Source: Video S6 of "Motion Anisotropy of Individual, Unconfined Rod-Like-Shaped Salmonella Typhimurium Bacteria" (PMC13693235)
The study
The authors film single Salmonella enterica serovar Typhimurium bacteria in liquid, track them automatically, and split each frame-to-frame displacement into parts parallel and perpendicular to the cell's long axis. Immobilised cells are rods about 3 µm long and 0.8 µm wide.

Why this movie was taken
It is one of three high-speed examples of wild-type bacteria. The cells constitutively express GFP from a plasmid, so the cell body is bright on a dark background; flagella are not labelled. Single-panel, greyscale widefield fluorescence, 63x oil objective, at room temperature in PBS-based solution, about 30 µm above the dish bottom. The focal plane is fixed, so the image is a 2D projection of 3D motion, and apparent size, shape and sharpness can change. Acquired at 250 frames per second (4 ms exposure); playback speed is not stated and no clock is printed. Scale bar 2 µm.

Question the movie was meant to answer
How is a bacterium's long axis oriented relative to its direction of travel, and how does this change over time?

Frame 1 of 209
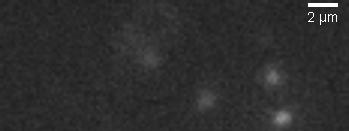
Each *Salmonella* cell here is a swimming machine: a stiff rod carrying several flagella, each turned by a rotary motor driven by ions crossing the inner membrane. From other work, counterclockwise rotation gathers the filaments into a bundle that pushes the cell forward while its body counter-rotates. When CheY-P switches one or more motors to clockwise, the bundle loosens and the cell tumbles into a new heading. At this scale viscosity dominates, so coasting is negligible, and Brownian collisions also jostle and turn the cell. A rod drifts more easily along its axis than across it, and the experiment asks how closely travel follows that axis, at 4 ms steps short enough to catch body wobble and reorientation.

Constitutive GFP fills the cytoplasm, so it reports body position and orientation but not flagella or motor state. At least four cells seem to be present at different depths: two fairly compact and bright, one dimmer, and one faint with diffuse haze beside it. None shows a clear 3 µm rod outline; the brighter spots are little over 1 µm across, so these cells are probably tilted steeply or seen nearly end-on, though defocus also hides their axes. A single frame cannot tell swimmers from drifting cells.

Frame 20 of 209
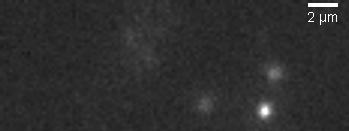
The brightest cell is probably swimming under flagellar power. It moves about 1.3 µm toward the dimmer cell in roughly 76 ms, near 16 µm/s, whereas diffusion alone would carry a rod this size only about 0.3 µm. Its body swings as it goes: the short projected axis slants one way, then the other, stands nearly crosswise to the path around frame 17, and shrinks to a compact, brighter spot by frame 20. Bundle torque on a counter-rotating body probably drives this wobble. Because the rod appears steeply tilted, even a modest wobble would swing its projection widely, so the crosswise view need not mean that it swims sideways. The brightening fits a cell turning end-on, stacking its GFP along the line of sight, or rising into focus. A tumble is possible, but the steady progress gives no clear sign of one.

The neighbour and the dimmer cell shift only about 0.3 µm, compatible with Brownian drift. The faintest cell fades, probably moving farther out of focus.

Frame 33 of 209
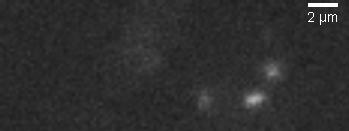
The bright cell is still swimming under power and still wobbling. It covers about 1 µm in 52 ms, near 20 µm/s, whereas its two neighbours shift only about 0.25 µm, so slow flow or Brownian motion could supply only a small part of its travel. Its path is uneven: a quick advance, a slower sideways stretch between frames 24 and 31, then another advance. Precession of the body around the swimming direction would produce such a wavy track, although a brief tumble is not excluded.

The cell is compact and bright at frames 20 and 24, but longer and dimmer between and after them, which favours repeated tipping toward end-on over a simple rise into focus. By frame 31 its axis lies roughly along its net path; 8 ms later it has swung more crosswise, far faster than Brownian rotation should turn a rod lying flat. Flagellar torque, exaggerated by steep tilt, probably explains this. The final projection, about 1.4 µm long, suggests the rod is lying flatter, though still tilted.

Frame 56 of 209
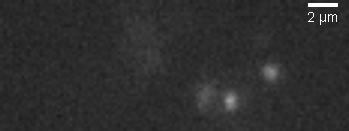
The bright cell keeps swimming toward the dimmer cell, covering about 1.6 µm in 92 ms, or roughly 17 µm/s in projection. It travels fairly straight overall, with sideways swings of about 0.1–0.3 µm and perhaps a slower last step. The neighbour shifts only 0.1–0.2 µm, again arguing against flow.

The swimmer's heading persists while its axis does not. It turns compact and crosswise by frame 37, lies close to its path through frames 41–48 with its slant reversing, then rounds up and stays crosswise from about 52 to 56. This return without a turn in the track supports wobble from the counter-rotating body over a tumble. Crosswise views near frames 17, 28–30, 37–40 and 52–56 recur every 40–60 ms, and the track swings to the same side at about the same times (17, 30, 41 and 55). A body turning near 20 Hz and carrying its centre along a helix would do both; body rotation measured in swimming *E. coli* is 23 ± 8 Hz (PMC12173490). The cycles are few and uneven, so this remains an estimate.

The dimmer cell becomes broader and more diffuse, probably tilting or changing depth. The swimmer is now within 2 µm of it in projection, but their different sharpness suggests separate depths, so contact cannot be inferred.

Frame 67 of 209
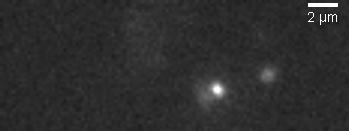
The swimmer is still driven by its flagella, but its progress becomes uneven. It covers about 1.2 µm in 44 ms, near 27 µm/s, while its brighter neighbour shifts only about 0.25 µm. It veers sideways to its earlier heading through frame 60, makes little net progress until 65, then jumps about 0.5 µm toward the dimmer cell in 8 ms. Swinging of the tilted body probably adds to the movement of its projected centre, so these bursts need not be changes in thrust. A brief tumble or loosened bundle is also possible during the stall.

The axis flips from crosswise to nearly along the earlier path and back within 16 ms, too fast for a steady turn near 20 Hz alone. Either the wobble is irregular, or steep tilt turns small movements of the body into large swings of its projection. The cell is longest and dimmest at frames 60–61, then shrinks to an intense spot by 67, consistent with turning end-on, perhaps nearer focus. It now overlaps the dimmer cell in projection, which shows no clear displacement that would indicate contact.

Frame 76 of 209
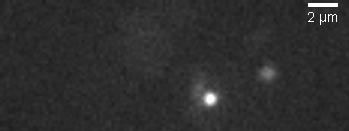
The swimmer's body is precessing, probably turned by counter-torque from its flagella. After little net travel to frame 69, its projected axis sweeps steadily in one rotational sense through nearly 180° in about 24 ms, then the cell contracts by frame 76 to a round spot about as wide as an immobilised rod, suggesting an end-on view. This implies roughly 20 Hz, in line with the rhythm of its earlier sideways swings, though one half-turn cannot establish a steady rate.

Meanwhile the cell's centre curves away from its sharper neighbour, ending about 0.8 µm from its start after 36 ms (near 22 µm/s), while that neighbour moves only 0.1–0.2 µm. One turn of a helical path could produce this arc, as could reorientation with a loosened bundle. Because the swimmer remains sharp, it is probably not travelling mainly in depth, so its steep tilt points to a large wobble.

The dimmer cell, about 1 µm away in projection, starts to respond or move by itself: its haze lengthens and its centre shifts by roughly 0.5 µm, away from the side on which the swimmer passes. Overlap makes these values rough, and contact remains unproven.

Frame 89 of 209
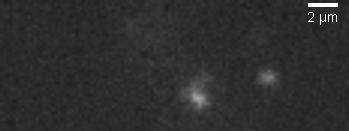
The swimmer tips out of its end-on pose, pauses in projection, then moves off again, probably still under flagellar power. In 8 ms the round spot becomes a dimmer, slanted streak. Swimming near 20 µm/s could change its depth by only about 0.16 µm in that time, so tilting, which spreads its GFP sideways, explains this better than defocus. Its centre hardly moves until frame 80, then travels about 0.8 µm away from its sharper neighbour in 36 ms, near 22 µm/s. Thrust directed partly in depth or a brief tumble could explain the pause. That neighbour drifts only about 0.3 µm.

The swimmer's projected axis lies roughly along its path around frame 83, then appears oblique by 89. This slower change weakens the idea of a steady 20 Hz precession, although overlap with the dimmer cell makes the later angles uncertain. The swimmer also stays blurred after frame 80, so my earlier argument against travel in depth no longer holds here.

The dimmer cell is turning as the swimmer passes within about 1 µm of it in projection. It appears as a streak standing roughly across the swimmer's path at frames 76–80 and leans over steadily to 89. Its outer end stays nearly still while the end beside the swimmer trails in the swimmer's direction, so flow around the swimmer, or contact, is probably swinging it.

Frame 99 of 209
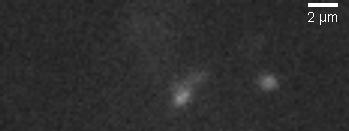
The swimmer keeps travelling away from its sharper neighbour, covering about 1.1 µm in 40 ms (near 28 µm/s), while that neighbour shifts about 0.3 µm in a different direction. Its heading is fairly steady, which favours continued thrust from a flagellar bundle over a tumble.

The body swings across this path. Its axis is oblique through frame 92, nearly along the path around 94, and oblique the other way by 97, a sweep of roughly 90° in 20 ms. The cell is most compact and intense mid-swing, then dims, as expected if its axis cones around the heading and tips most in depth halfway across. Half a cone in 20–30 ms would mean about 17–25 Hz, so precession near 20 Hz regains some support, though its regularity remains unproven.

The dimmer cell goes on turning and flattening into a slanted streak, now only about 20–25° from the swimmer's path. Its outer end stays nearly in place, while the end nearest the swimmer swings along in the swimmer's direction. This looks like a rod levered round by the swimmer's passage rather than one carried bodily along, although the overlap blurs its inner end.

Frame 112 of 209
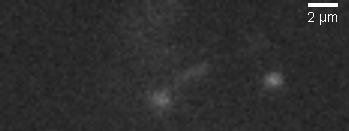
The swimmer keeps moving away from its sharper neighbour under flagellar power, covering about 1.4 µm in 52 ms (near 27 µm/s) along a nearly straight track. Its body still wobbles strongly: the oblique cell contracts to a bright round spot by frame 103, suggesting an end-on pose, then reappears at frame 105 with a similar slant. By 110–112 it is broad and slants the other way. This end-on passage does not fit the simple, regular cone I proposed near 20 Hz. The straight track again argues against a tumble.

The swimmer stays dim and diffuse from 108, so it is probably also leaving the focal plane, making its later axis uncertain.

The swimmer has now cleared the dimmer cell, which is left as a faint rod about 2.5 µm long, probably lying nearly flat but out of focus. Since frame 64 this rod has turned through roughly 80° and moved almost 2 µm; diffusion over that time should give about 0.5 µm and, for a flat rod, some 15–20°. Its response while the swimmer passed beside it makes a hydrodynamic push or brief contact likely, though movement by its own flagella is not excluded. The neighbour shifts about 0.4 µm the opposite way to the swimmer and changes shape modestly, compatible with Brownian drift and tilting.

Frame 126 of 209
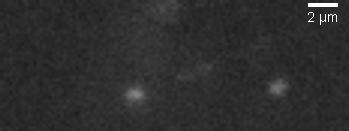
The swimmer is still driven by its flagella, covering about 1.75 µm in 56 ms (near 31 µm/s), and its nearly straight track continues to argue against a tumble. Its projected axis now stays closer to its travel: it lies almost along the path at frame 119, slants one way at 121, the opposite way at 124, then returns near the path by 126. Swinging about a persistent heading fits a counter-rotating body wobbling on its bundle. Progress slows briefly around 119–121, possibly because the centre of the tilted body shifts as the slant changes.

The swimmer brightens again after 112, so it is not steadily leaving focus as I suggested.

The neighbour shifts about 0.6 µm, more than the roughly 0.25 µm typical of diffusion over this time. It may be weakly propelled; simple uniform flow is less likely, because the dimmer rod moves only about 0.3 µm in a different direction while fading, probably through tilt or depth.

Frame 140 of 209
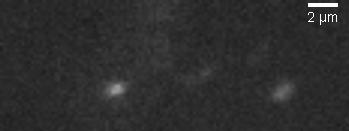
The swimmer is still being pushed by its flagella, covering about 1.3 µm in 56 ms (near 23 µm/s). Its track zigzags slightly but its heading holds, so there is again no clear sign of a tumble. The lower projected speed need not mean weaker thrust, because part of the motion may now run in depth.

The body keeps rocking about this heading. Its blurred axis slants weakly one way at frame 128, the opposite way at 131, back by 135, and over again by 138–140. Matching slants recur about 28 ms apart, which would put the wobble near 35 Hz, faster than the 20 Hz I proposed, though two poorly resolved cycles cannot settle it. The cell is broad and dim at 128–131 but compact and bright by 140, probably from tipping, rising into focus, or both.

The neighbour broadens, dims and moves about 0.5 µm, roughly opposite to the swimmer. The faint rod also shifts almost 0.5 µm, in a broadly similar direction, so a weak shared flow now looks as likely as propulsion of the neighbour. Fluid driven backward by the swimmer's flagellar bundle could add to the rod's drift, but that is a guess.

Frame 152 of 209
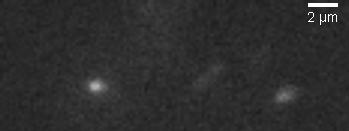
The swimmer's flagella keep driving it forward at a strikingly even rate: it covers about 1.35 µm in 48 ms (near 28 µm/s), advancing about 0.2 µm every 8 ms with only slight sideways excursions. This continuous, straight progress again gives no sign of a tumble.

Its body rocks about that heading in a clearer cycle. The projected axis slants one way through frame 142, crosses the path by 144, slants the opposite way at 146, returns through the path at 148 and regains its first slant by 150, before shortening at 152. That is about 32 ms per cycle. Matching slants since frame 128 recur 28–44 ms apart, so an irregular wobble near 25–35 Hz now fits better than my 20 Hz estimate. Body counter-rotation with the bundle slightly off-axis probably causes it.

The neighbour shifts only about 0.2 µm, which weakens my suggestion of propulsion. The faint rod drifts about 0.5 µm, again opposite to the swimmer, and its slant steepens by some 10–15°. Passive turning could supply the rotation; the drift is slightly more than typical diffusion.

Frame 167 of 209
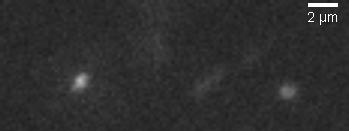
The swimmer is still under way, but its forward progress weakens toward the end. It covers about 1.05 µm in 60 ms (near 17 µm/s), well below its earlier steady pace. It advances at about 20–35 µm/s until frame 162, then at only about 10 µm/s along its heading. The cell becomes more compact and brighter at 165–167, so thrust may be partly directed in depth. A loosening bundle is also possible, and only the next heading can help separate them.

The body still rocks. The same oblique slant appears at frames 154–155 and 162, about 30 ms apart, and between them the axis crosses the path and slants some 30° the other way at 158. This full swing fits the 25–35 Hz wobble. It then swings through roughly 100° in 20 ms, ending steeply across its track, a wider excursion than the cycle before it.

The neighbour rounds up, probably tipping end-on, and shifts about 0.3 µm, as passive drift would allow. The faint rod measures nearly 3 µm at frame 162, so it lies almost flat, and drifts about 0.35 µm, partly across its axis, which suggests Brownian motion rather than swimming.

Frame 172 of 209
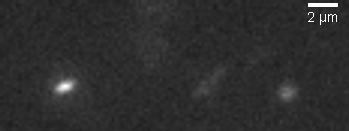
The swimmer surges forward on nearly the same heading, so its slowdown before frame 167 was probably not a tumble, and a loosened bundle now looks less likely. It covers about 1.1 µm in 20 ms, near 55 µm/s, while the neighbour moves under 0.1 µm and the faint rod stays almost in place, so flow is not carrying it. A doubling of flagellar thrust is not needed: averaged with the preceding slow 20 ms, its speed is about 33 µm/s, close to its earlier pace. The tilted body probably swung its centre back and then forward, or its best-focused part shifted along the cell.

The body also realigns. Its axis is steepest across the path at 168, then turns steadily in one sense by about 50–60° in 16 ms, lying nearly along its travel by 172. It becomes brighter and sharper as it does so, probably rising into focus, but at about 1.5 µm long it remains tilted. The sweep is less than one wobble cycle, so it adds no new rate.

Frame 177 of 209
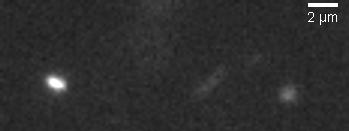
The swimmer keeps advancing under flagellar power on much the same heading, covering about 0.6 µm in 20 ms (near 31 µm/s), while the neighbour and faint rod hardly move. This return to its earlier pace supports reading the preceding surge as body swing or a focus shift rather than a lasting rise in thrust.

The body swings through its direction of travel. Its axis starts about 40° to one side of this interval's track, lies slightly past the track by frame 175 after a turn of roughly 55° in 12 ms, then swings back a little and stays within about 15° of it. Passive rotation would rarely turn a rod lying flat that far so quickly, so torque from the flagella, exaggerated by tilt, probably drives it. The sweep then stalls rather than completing a cycle, so it gives no new wobble rate.

The cell brightens while remaining roughly 1.4 µm long, which favours a rise into focus over simple tipping toward end-on. Nothing here suggests a tumble.

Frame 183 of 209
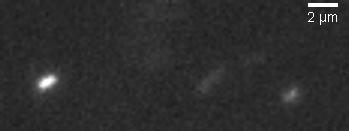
The swimmer keeps moving under flagellar power while its body swings back through its direction of travel. It covers about 0.6 µm in 24 ms (near 25 µm/s), slowly to frame 179 and then at about 30 µm/s, with only a small sideways arc. The neighbour shifts under 0.2 µm and the faint rod hardly moves, so flow does not explain this.

The projected axis turns roughly 55–60° between frames 177 and 182, crossing the path near 179–180, then steadies about 30° off it. The stall I noted was therefore probably a turning point: a slant similar to the one at 172 returns about 40 ms later, near 25 Hz and at the slow end of my earlier range. The heading shifts by perhaps 15–20°, much less than the axis, favouring wobble about a working bundle over a tumble.

The cell remains about 1.4 µm long but its outline narrows, so it is probably still steeply tilted and near focus.

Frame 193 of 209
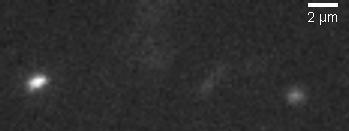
The swimmer completes its clearest out-and-back body swing so far while its heading holds, which supports wobble about a working flagellar bundle over a tumble. Its projected axis starts about 30° to one side of its path, crosses the path near frame 186, reaches about 50° on the other side by 188, then recrosses near 190 and regains its first slant by 193. That is about 40 ms per cycle, matching the preceding recurrence near 25 Hz. A tilted body coning around its heading would rock this way in side view; the unequal extremes suggest some irregularity or tilt of the path itself.

Net progress is about 0.65 µm (near 17 µm/s), slow between frames 185 and 190 and quicker before and after. The slowdown coincides with the large swing, so shifting of the body's centre may explain it, though weaker thrust or travel in depth remains possible.

The neighbour rounds up, probably tipping end-on, and shifts about 0.35 µm, compatible with Brownian drift. The faint rod fades almost in place.

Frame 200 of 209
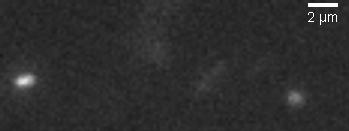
The swimmer's flagella drive it at a brisk, fairly even pace again, about 0.85 µm in 28 ms (near 30 µm/s), on an almost unchanged heading. This quick recovery suggests the earlier slowdown was body swing or travel in depth rather than a lasting loss of thrust.

The body makes another nearly complete out-and-back swing. Its projected axis moves from about 30° on one side of the path, through the path soon after 194, to some 15–20° on the other side at 195–197, then recrosses near 198–199 and nears its first slant by 200. That implies roughly 30 ms per cycle, faster and narrower than the preceding 40 ms swing, so wobble between 25 and 35 Hz remains the best estimate. The cell's centre also bows sideways by only 0.1–0.15 µm, as expected if the body cones around a slightly helical path.

The neighbour shifts about 0.15 µm, as diffusion allows. The faint rod becomes more visible, near 2.7 µm long, so it still lies almost flat while barely moving.

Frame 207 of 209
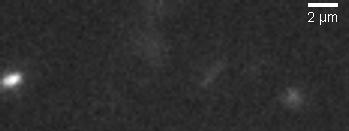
The swimmer's flagella keep pushing it along almost the same heading, about 0.9 µm in 28 ms (near 31 µm/s), and its body makes another full rocking swing about that path. Its projected axis starts 10–20° to one side, crosses the path around frame 201, reaches about 30° on the other side by 202, recrosses between 203 and 205 and is back to its first slant by 206, then goes further by 207. The last two opposite extremes lie only about 24 ms apart, so my 25–35 Hz range should extend to roughly 40 Hz. That variable rate and amplitude suggest an irregular wobble, probably from body counter-rotation under an off-axis bundle, seen in projection.

Progress slows mildly around 203–205 as the axis swings back, probably from a shift of the body's centre. There is still no sign of a tumble.

The neighbour broadens, dims and shifts about 0.2 µm, as passive tilting or a depth change would allow. The faint rod merely drifts.

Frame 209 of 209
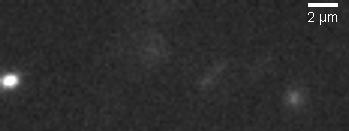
The swimmer ends the movie still moving, with its body tipping toward end-on, probably as part of the wobble from its counter-rotating body. Within 8 ms its projection shortens from about 1.3 µm to a rounder, brighter spot about 1 µm long, as its GFP stacks along the line of sight. Its slant fades with this shortening, so the last heading-to-axis angle is poorly defined. Net travel is about 0.2 µm (roughly 20–25 µm/s), forward and sideways in the first step, then slightly back sideways in the second. Such a small zigzag fits body swing, although two steps cannot exclude a tumble starting. Part of the cell's halo may be cut off at the field edge.

The neighbour becomes a little more compact and the faint rod hardly moves, as passive drift allows.

Across the movie, this swimmer's heading mostly persisted while its projected axis swung to either side, but its alignment improved. Up to frame 76 the axis typically lay about 45° from the local path, no closer than chance would give; afterwards it typically lay about 20° from it and rarely more than 40°. Orientation was therefore a poor guide to travel early on and a fair one later. Flagellar motion remains inferred, and steep tilt probably exaggerated the angles.

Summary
A *Salmonella* swimmer pushes itself with rotary-motor-driven flagella while its body counter-rotates. GFP shows only the body, so flagellar action is inferred. One bright cell swam about 18 µm net in 0.83 s (near 22 µm/s), with its overall heading nearly constant. It averaged about 17 µm/s up to frame 76 (0–0.30 s), with its axis poorly aligned and its track swinging sideways at roughly 20 Hz. Around frames 57–76 (0.22–0.30 s), beside the dimmer cell, its progress became irregular, its axis turned through nearly half a circle, and it reached an end-on pose. A brief tumble there is possible, but no lasting reorientation followed. It then went on at about 25 µm/s with its axis held closer to its path. As it passed, between frames 64 and 106 (0.25–0.42 s), the dimmer cell turned through roughly 80°, flattened into a faint rod and moved almost 2 µm, far beyond diffusion. From frames 128 to 207 (0.51–0.82 s) the swimmer's body rocked irregularly at about 25–40 Hz, although sampling was too short to prove a rate; measured body rotation in swimming *E. coli* is 23 ± 8 Hz (PMC12173490). The swimmer ended compact and still moving.

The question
The movie answers partly. In projection, this swimmer's long axis was not fixed along its travel, and how well it aligned changed. Up to frame 76 it was typically about 45° from the local path, as chance alone would give, with crosswise poses at 17, 28–30, 37 and 52–56 and near alignment at 41–48. Afterwards it was typically about 20° from the path, and within 40° about nine times in ten, swinging to either side often within 10–30 ms, with a rare steep pose at 168. Frames 142–150, 177–193 and 201–207 show the clearest out-and-back swings while heading persisted. Wobble about a working flagellar bundle is the likeliest cause. End-on or nearly round poses (76, 103, 209) leave the angle undefined, and one projected swimmer with hidden flagella cannot give true 3D angles or a general rule for the strain.

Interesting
1. The swimmer's alignment and speed improved together after frames 57–76. A tighter or better-centred bundle, formed after brief loosening, would explain both; a path tilted less in depth could raise the projected speed and change the apparent angles too. Low to moderate confidence. Test: labelled flagella in 3D, comparing wild type with a smooth-swimming *cheY* mutant.

2. The dimmer cell's turn coincided with the swimmer passing about 1 µm away in projection: its outer end stayed nearly still while the near end followed the swimmer. Flow from the swimmer or brief contact is likelier than chance, but depth is unknown and the cell may have flagella of its own. Later this rod and the neighbour each drifted about 1.5 µm or more, broadly opposite to the swimmer, so weak shared flow is as plausible as propulsion. Moderate confidence for the interaction. Test: 3D imaging of passes beside non-flagellated cells and tracer beads.

3. The swimmer rarely looked longer than 1.5 µm, even crosswise, although the faint rod showed nearly 3 µm. Bright, focused swimmers in the two other high-speed movies checked look equally compact, so this is not peculiar to one recently divided cell. Swimming cells may generally be shorter than the immobilised ones, or the sharpest images may favour tilted cells. Low to moderate confidence. Test: multi-plane imaging, comparing wobble with true length.

